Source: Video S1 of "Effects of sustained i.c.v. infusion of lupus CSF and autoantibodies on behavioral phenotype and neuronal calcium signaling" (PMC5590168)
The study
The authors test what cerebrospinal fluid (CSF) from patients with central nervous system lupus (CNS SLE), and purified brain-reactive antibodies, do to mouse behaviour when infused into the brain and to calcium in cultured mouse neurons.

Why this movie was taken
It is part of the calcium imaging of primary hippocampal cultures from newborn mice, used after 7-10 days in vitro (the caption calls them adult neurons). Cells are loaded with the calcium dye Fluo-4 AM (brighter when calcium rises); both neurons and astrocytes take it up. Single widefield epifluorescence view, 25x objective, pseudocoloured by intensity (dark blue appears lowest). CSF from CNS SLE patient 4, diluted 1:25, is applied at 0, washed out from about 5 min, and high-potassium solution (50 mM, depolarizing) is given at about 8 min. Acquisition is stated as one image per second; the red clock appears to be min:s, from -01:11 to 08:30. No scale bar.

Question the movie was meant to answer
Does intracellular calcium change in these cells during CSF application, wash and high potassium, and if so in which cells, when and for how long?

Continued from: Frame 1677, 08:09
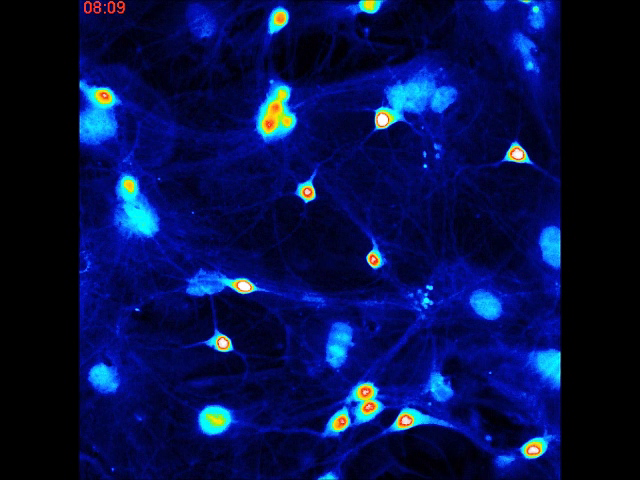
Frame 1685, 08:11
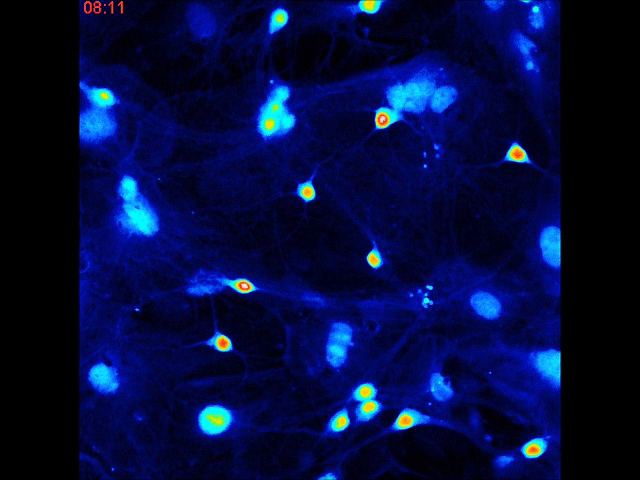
The neurons now empty their cell bodies of calcium, with pumps, exchangers and mitochondria probably removing it as entry has largely stopped. Fluo-4 falls in nearly every presumed neuronal soma by 08:10 and again by 08:11, with no rebound, which supports the view that the membranes have repolarized. The upper cluster still leads, and the compact cell against the left-hand flat cell falls just as fast, so it behaves like a neuron. The spindle-shaped soma and the triangular one beside the upper flat cells lag, keeping saturated cores until 08:10 and remaining near the top of the scale at 08:11. They may have loaded more calcium than the scale shows, rather than pumping more slowly.

The presumed astrocytes mostly hold their calcium over these two seconds, as does the isolated rounded cell, consistent with store release or slower clearance. The upper-edge flat cell and the one beside the spindle-shaped neuron do dim, so astrocyte recovery is beginning unevenly.

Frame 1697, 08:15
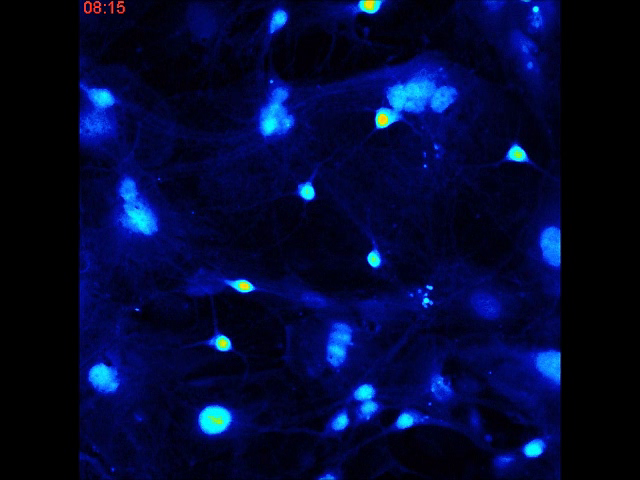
The neurons keep clearing their cell bodies without a rebound, so the potassium-driven load is reversible, at least so far. Fluo-4 falls second by second in most presumed neuronal somata; the packed lower trio and the broad triangular neuron are well down by 08:13, then decline more gently. The spindle-shaped soma and the triangular one beside the upper flat cells leave the top of the scale by 08:12 and then fall steadily, which favours a larger hidden load over failing pumps. The compact cell cut off by the upper edge barely declines, perhaps because its clearance is slower or it is not a neuron.

The presumed astrocytes recover on separate schedules. The oval cell beside the granules drops from strong at 08:12 to near rest by 08:15, about 12 s after its rise, like a single store-release transient ended by SERCA uptake. The flat cells beside the spindle-shaped neuron and at the upper edge also nearly recover, while the edge pair and the isolated rounded cell stay high. A shared stimulus thus started these responses, but each cell's own release and clearance probably ends them.

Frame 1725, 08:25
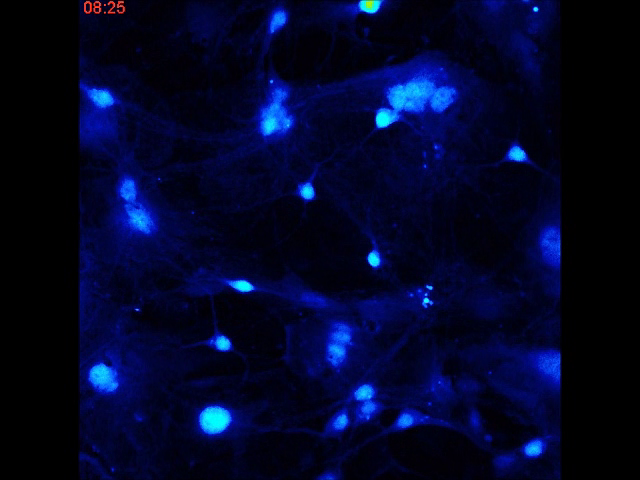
The neurons finish the fast part of clearing the potassium load and settle into a slow tail. The spindle-shaped soma and the triangular ones, the last with high central cores, lose them between 08:15 and 08:20, then change little by 08:25. Such slowing fits pumps and exchangers working less as calcium nears rest, with the dye, other buffers and mitochondria probably returning some of what they took up. No rebound appears, so most neurons handle a strong depolarization with largely reversible loading minutes after CSF exposure, which argues against gross, lasting damage to clearance. The compact cell at the upper edge, which had risen slowly, also falls slowly and steadily, so it is probably not a neuron.

The presumed astrocytes also wind down at their own pace. The oval cell disappears into background by about 08:20, the upper-corner patches and the mottled cell above the broad triangular neuron fade, and the edge cells decline gradually, still somewhat raised at 08:25. No new transient starts, consistent with SERCA refilling after release. The isolated rounded cell loses most of its slow rise, so it does handle calcium, but it stays as bright as it nearly always was, supporting thickness, dye loading or chronically high calcium.

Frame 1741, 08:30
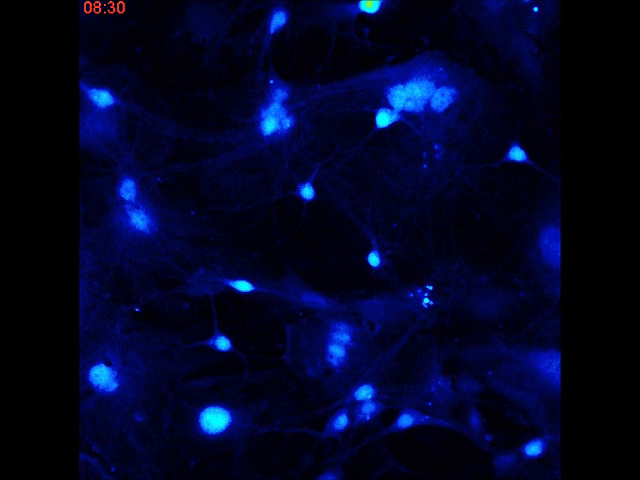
The culture settles toward rest as the recording ends, without quite reaching it. The presumed neuronal somata hold nearly steady, visibly brighter in Fluo-4 than just before potassium, so part of the load or its buffered tail remains. The compact cell at the upper edge is still coming down slowly. The two presumed astrocytes at the edge of view keep sinking gradually toward their earlier level, with no new transient, probably as SERCA and membrane pumps finish clearing calcium some 25 s after their potassium response began.

Across the movie, the presumed neurons surged twice: once for roughly 10-30 s at CSF arrival, and once, more strongly, under potassium. Between the two surges many carried a low, slow elevation in CSF that partly fell within 5-15 s of washout, and one fired three times alone. The astrocytes cycled before, during and after CSF, with damping peaks, then rose together after potassium. The patient's CSF therefore probably triggers a brief network excitation followed by a weak, partly reversible one. Without control CSF or receptor blockers this movie cannot assign either to autoantibodies. The recording also stops too soon to show whether astrocyte cycling resumes.

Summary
This mixed culture runs two calcium systems. Presumed neurons hold calcium low until excitation opens membrane channels. Presumed astrocytes cycle slowly, probably by IP3-driven store release and SERCA reuptake, already before CSF (-01:11 to 00:00). At 00:01 the neurons flood with calcium almost together, peak at 00:03-00:04, lose most of it by 00:10-00:31 and echo faintly at 00:12, so the first drive probably desensitised. From about 00:50 many somata climb again, slowly and far less, and stay raised in CSF; one triangular neuron fires alone at 03:08, 04:04 and 04:39. Within 5-15 s of the wash at 05:00, part of this elevation falls away, though some somata then drift up again. Meanwhile astrocytes fire on separate schedules with weakening peaks, one about once a minute from 01:43 into the wash. At 08:01 high potassium depolarizes the neurons, and calcium fills somata and a dense neurite web. Astrocytes join at 08:03-08:05. Neurites lose more than half of their rise by 08:09 and somata clear more slowly, probably because thin processes have more pump-bearing membrane per volume. At 08:30 many somata remain brighter than before potassium.

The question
The movie answers partly. Calcium rises in most presumed neurons within about a second of CSF onset, for roughly 10-30 s. A weaker elevation follows from about 00:50 to washout, in many but not all somata, and partly reverses on washout. Drift in wash and a change in background haze make its size uncertain. Washout brings no surge. High potassium produces a stronger neuronal rise (08:01-08:07), with clearance from 08:07-08:08 and a slow tail. Astrocytes cycle before, during and after CSF, so a CSF effect on them is unproven; under potassium several rise together. Cell identity rests on shape and response, and saturation hides potassium peaks. Human CSF has been reported to raise activity and synchrony in neuronal cultures within minutes (PMC4777716), so without control CSF or antibody depletion the active component stays unknown.

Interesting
1. CSF seems to act twice on neurons: a burst, then a low elevation that falls in many somata after washout. A tonic drive, such as receptor activation or gathered glutamate, could explain the second phase. Confidence is moderate for the fall at washout, low for its cause, since several somata rise again in wash. Ratiometric dye, vehicle and control-CSF exchanges, tetrodotoxin and glutamate-receptor block would test it.

2. The flat cell near the broad triangular neuron repeats every 59-74 s, slowing late, while its edge neighbour drifts from leading by 15 s to lagging by about 8 s. This suggests independent store-based oscillators, with weak coupling possible. In striatal slices, blocking SERCA cut the rate of slow astrocyte calcium oscillations to about a third (PMC3893197). Confidence is moderate. An astrocyte marker, store depletion and gap-junction block would test it here.

3. Separate flat cells rise almost together 1-3 s after the neurons in potassium, and two rounded or compact cells climb over 7-11 s. Neuronal glutamate or ATP could recruit them, but potassium may act directly. I am fairly sure of the lag, not the cause. Tetrodotoxin would not stop potassium-evoked release, so use calcium-channel block, receptor antagonists and neuron-free astrocyte cultures.

